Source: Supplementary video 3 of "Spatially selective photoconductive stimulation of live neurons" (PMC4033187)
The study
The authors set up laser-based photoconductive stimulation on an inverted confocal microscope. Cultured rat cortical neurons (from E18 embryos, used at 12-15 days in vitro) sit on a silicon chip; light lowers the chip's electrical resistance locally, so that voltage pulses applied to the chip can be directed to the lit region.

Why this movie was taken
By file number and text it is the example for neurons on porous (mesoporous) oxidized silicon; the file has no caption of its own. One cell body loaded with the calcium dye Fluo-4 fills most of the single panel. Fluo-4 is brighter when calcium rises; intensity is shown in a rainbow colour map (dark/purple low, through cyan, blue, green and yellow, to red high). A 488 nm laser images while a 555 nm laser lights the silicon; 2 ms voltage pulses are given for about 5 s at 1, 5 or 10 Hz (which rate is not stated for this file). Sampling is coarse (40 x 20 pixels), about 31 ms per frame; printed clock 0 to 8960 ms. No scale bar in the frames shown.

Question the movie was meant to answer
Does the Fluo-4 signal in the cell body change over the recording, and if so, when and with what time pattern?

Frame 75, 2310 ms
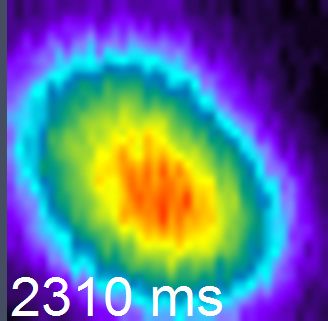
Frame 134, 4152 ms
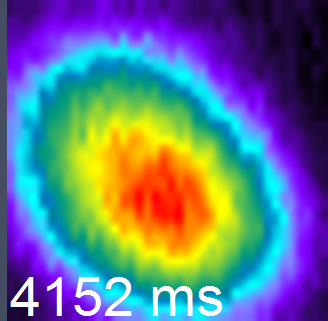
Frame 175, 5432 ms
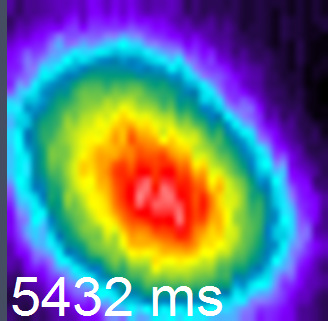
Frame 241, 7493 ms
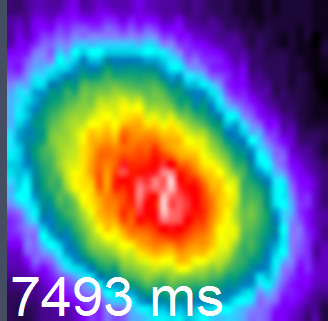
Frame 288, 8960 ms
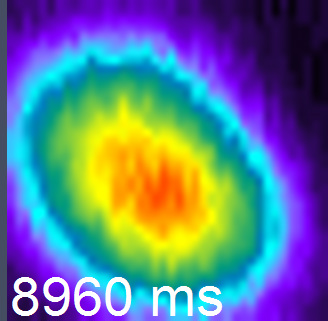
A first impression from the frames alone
Clearance slows after the train compared with the same brightness between bouts. Seen: the soma dims gradually from about 6.3 s, and at 8960 ms the core is only back to about its 2310 ms level. At matched brightness it dims less than half as fast as between earlier bouts. Clearance therefore depends on history, not only on the current calcium level. Known: mitochondria load during large calcium rises and release calcium slowly, and in other neurons this can hold cytosolic calcium above rest. Inference: mitochondrial or endoplasmic reticulum return, filled slow buffers, sodium loading that weakens sodium-calcium exchange, or a small continuing entry could each cause it. Faster early decays may also include calcium redistributing within the soma rather than leaving it.

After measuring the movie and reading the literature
Slow calcium tail fits two-speed decay
In one neuron, the calcium glow fades about 2.5 times more slowly after the last of six pulses than at the same brightness in three of the four earlier intervals that can be compared, and a simple model with two fixed speeds of decay can reproduce this without any change in the cell's clearing machinery, though the cause was not tested.

What cannot be tested comes first: there is no voltage record, blocker, low-affinity dye or repeat of this cell, so the cause of the slow tail is inference.

A cultured cortical neuron on porous oxidized silicon received voltage pulses at 1 Hz; Fig. 4L appears to show this cell, and six rises are seen. The first reader proposed that clearance afterwards depends on history.

The slow tail is real in this one cell. At equal brightness, the soma without clipped pixels dims at -0.68, -0.87 and -0.72 dF/F per s in intervals 2, 3 and 4, but at -0.29 to -0.31 in the tail, ratios 0.35-0.42. Areas above fixed colours, which need no calibration, agree in direction (0.28-0.61). The claim 'less than half' holds in 3 of 4 matchable intervals: for interval 5 the ratio is 0.73, and in the right and bottom halves it is 0.96-0.97, no slowing. So the effect is partly spatial.

The reader is right that a single speed set by the present level does not describe this. That does not require altered clearance. With a fast and a slow component, intervals are mostly fast and the late tail mostly accumulated slow decay. A fixed kernel with entry allowed to outlast pulse 6 gives a ratio of 0.38 against 0.34 observed, rms 0.018; the best kernel from the train gives a tail slope of -0.337 against -0.297.

Several results limit this. Nearly equal kernels give tail slopes from -0.23 to -0.49, and brief input with a linear dye fits poorly. Late entry is suggested by the drawn-out rises 5 and 6 and a hesitation near 6.7-7.1 s in 8 of 8 brightness bands, but an assumed dye ceiling with brief input also does fairly well (ratio 0.42). The fractional rate falls through the train, 1.07 to 0.51 per s, which real slowing of clearance would also give.

None of the 3 other movies clearly repeats it. Movie 2 gives 0.85-1.03 for intervals 2-5, but only in the early tail. Movie 4 is irregular and holds almost flat before falling faster. Movie 1 is near noise.

The paper's mean traces stop at 7 s, before the windows used here. The nearest opened paper describes two-component, stimulation-dependent decay in DRG neurons. What is left as new is one matched-brightness comparison in one soma, with an ordinary likely explanation.

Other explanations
1. Clearance machinery really slows with load (mitochondrial or ER return, filled buffers, sodium loading): about 0.15. For: ratios 0.35-0.42; fractional rate falls through the train, 1.07 to 0.51 per s, and to about 0.3 after it. Against: absolute slope in interval 5 is not below interval 2 (-0.707 vs -0.681), though at a higher level; fixed kernels reproduce most of it. The decisive tests (blockers) cannot be run here. Mitochondrial return could also be the slow component of the favoured reading.

2. Continuing entry with a single clearance speed: about 0.12 as sole cause. For: hesitation at 6.7-7.1 s; Movie 4 stays almost flat at 6.7-7.85 s (0.022 per s) and then falls faster (0.23 per s) at a lower level, which simple passive decay does not give. Against: with a 1.2 s clearance time, entry must stay at 0.57-0.97 per s for over 2 s, 50-90% of the mean of 1.11 during stimulation. Not excluded without voltage.

3. Spatial redistribution or slight movement: about 0.1 as main cause. For: slowing is weaker in right/bottom and absent there for interval 5; the bright area shifts. Against: every half still shows 0.62 or less for intervals 2-4.

4. Display, clipping, bleaching: about 0.03. Against: unclipped regions and fixed-colour areas agree and background is stable.

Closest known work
Nearest opened: PMC6709205 (by passage). GCaMP6s in DRG neurons; two-component exponential decay fits best, the first decay time lengthens with stimulation frequency, and trains over 50 action potentials can give a plateau during decay. Same: two-component, stimulation-dependent decay. Differs: DRG neurons, protein indicator, no matched-level test within a train. Left as new: only a matched-brightness comparison inside one 1 Hz train, in one cortical soma.

PMC4033187 (source, opened): same data as means; no decay analysis found.

PMC7685170 (opened by passage): biexponential, slow decay in mossy fibre boutons, attributed to slow extrusion and buffering.

PMC11452489 (opened by passage): cultured cortical neurons; calcium signal grows with plateau duration. Makes prolonged entry plausible; spontaneous activity.

PMC8172942 (opened by passage): mitochondrial efflux is slower than uptake, yet removing the exchanger left the terminal's cytosolic clearance time unchanged (0.43 vs 0.44 s). Speaks mildly against a mitochondrial cause, in another compartment and after a 1 s train.

From memory only, not found by search 27: activity-dependent depression of calcium extrusion in dendrites and spines (Scheuss and colleagues, 2006), the likely precedent for the strong reading.

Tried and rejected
Single-exponential clearance with free pulse sizes and durations (rms at least 0.060). Dye saturation as the sole cause: it does not rescue a single exponential, and a monotone dye curve acting on one shared calcium level cannot change a matched-level ratio; but saturation plus two exponentials with short input does fairly well (rms 0.029, ratio 0.42), so it is not rejected as a contributor. Two exponentials with short input and linear dye (rms about 0.046). A smooth biexponential tail leaves systematic residuals up to about 0.03. Movie 1 as a repeat: slopes near noise. Movie 2 as a strong negative: withdrawn, because its matches for intervals 2-5 are early in the tail. Ten literature searches gave no exact match; they cover only titles and abstracts of openly licensed papers.

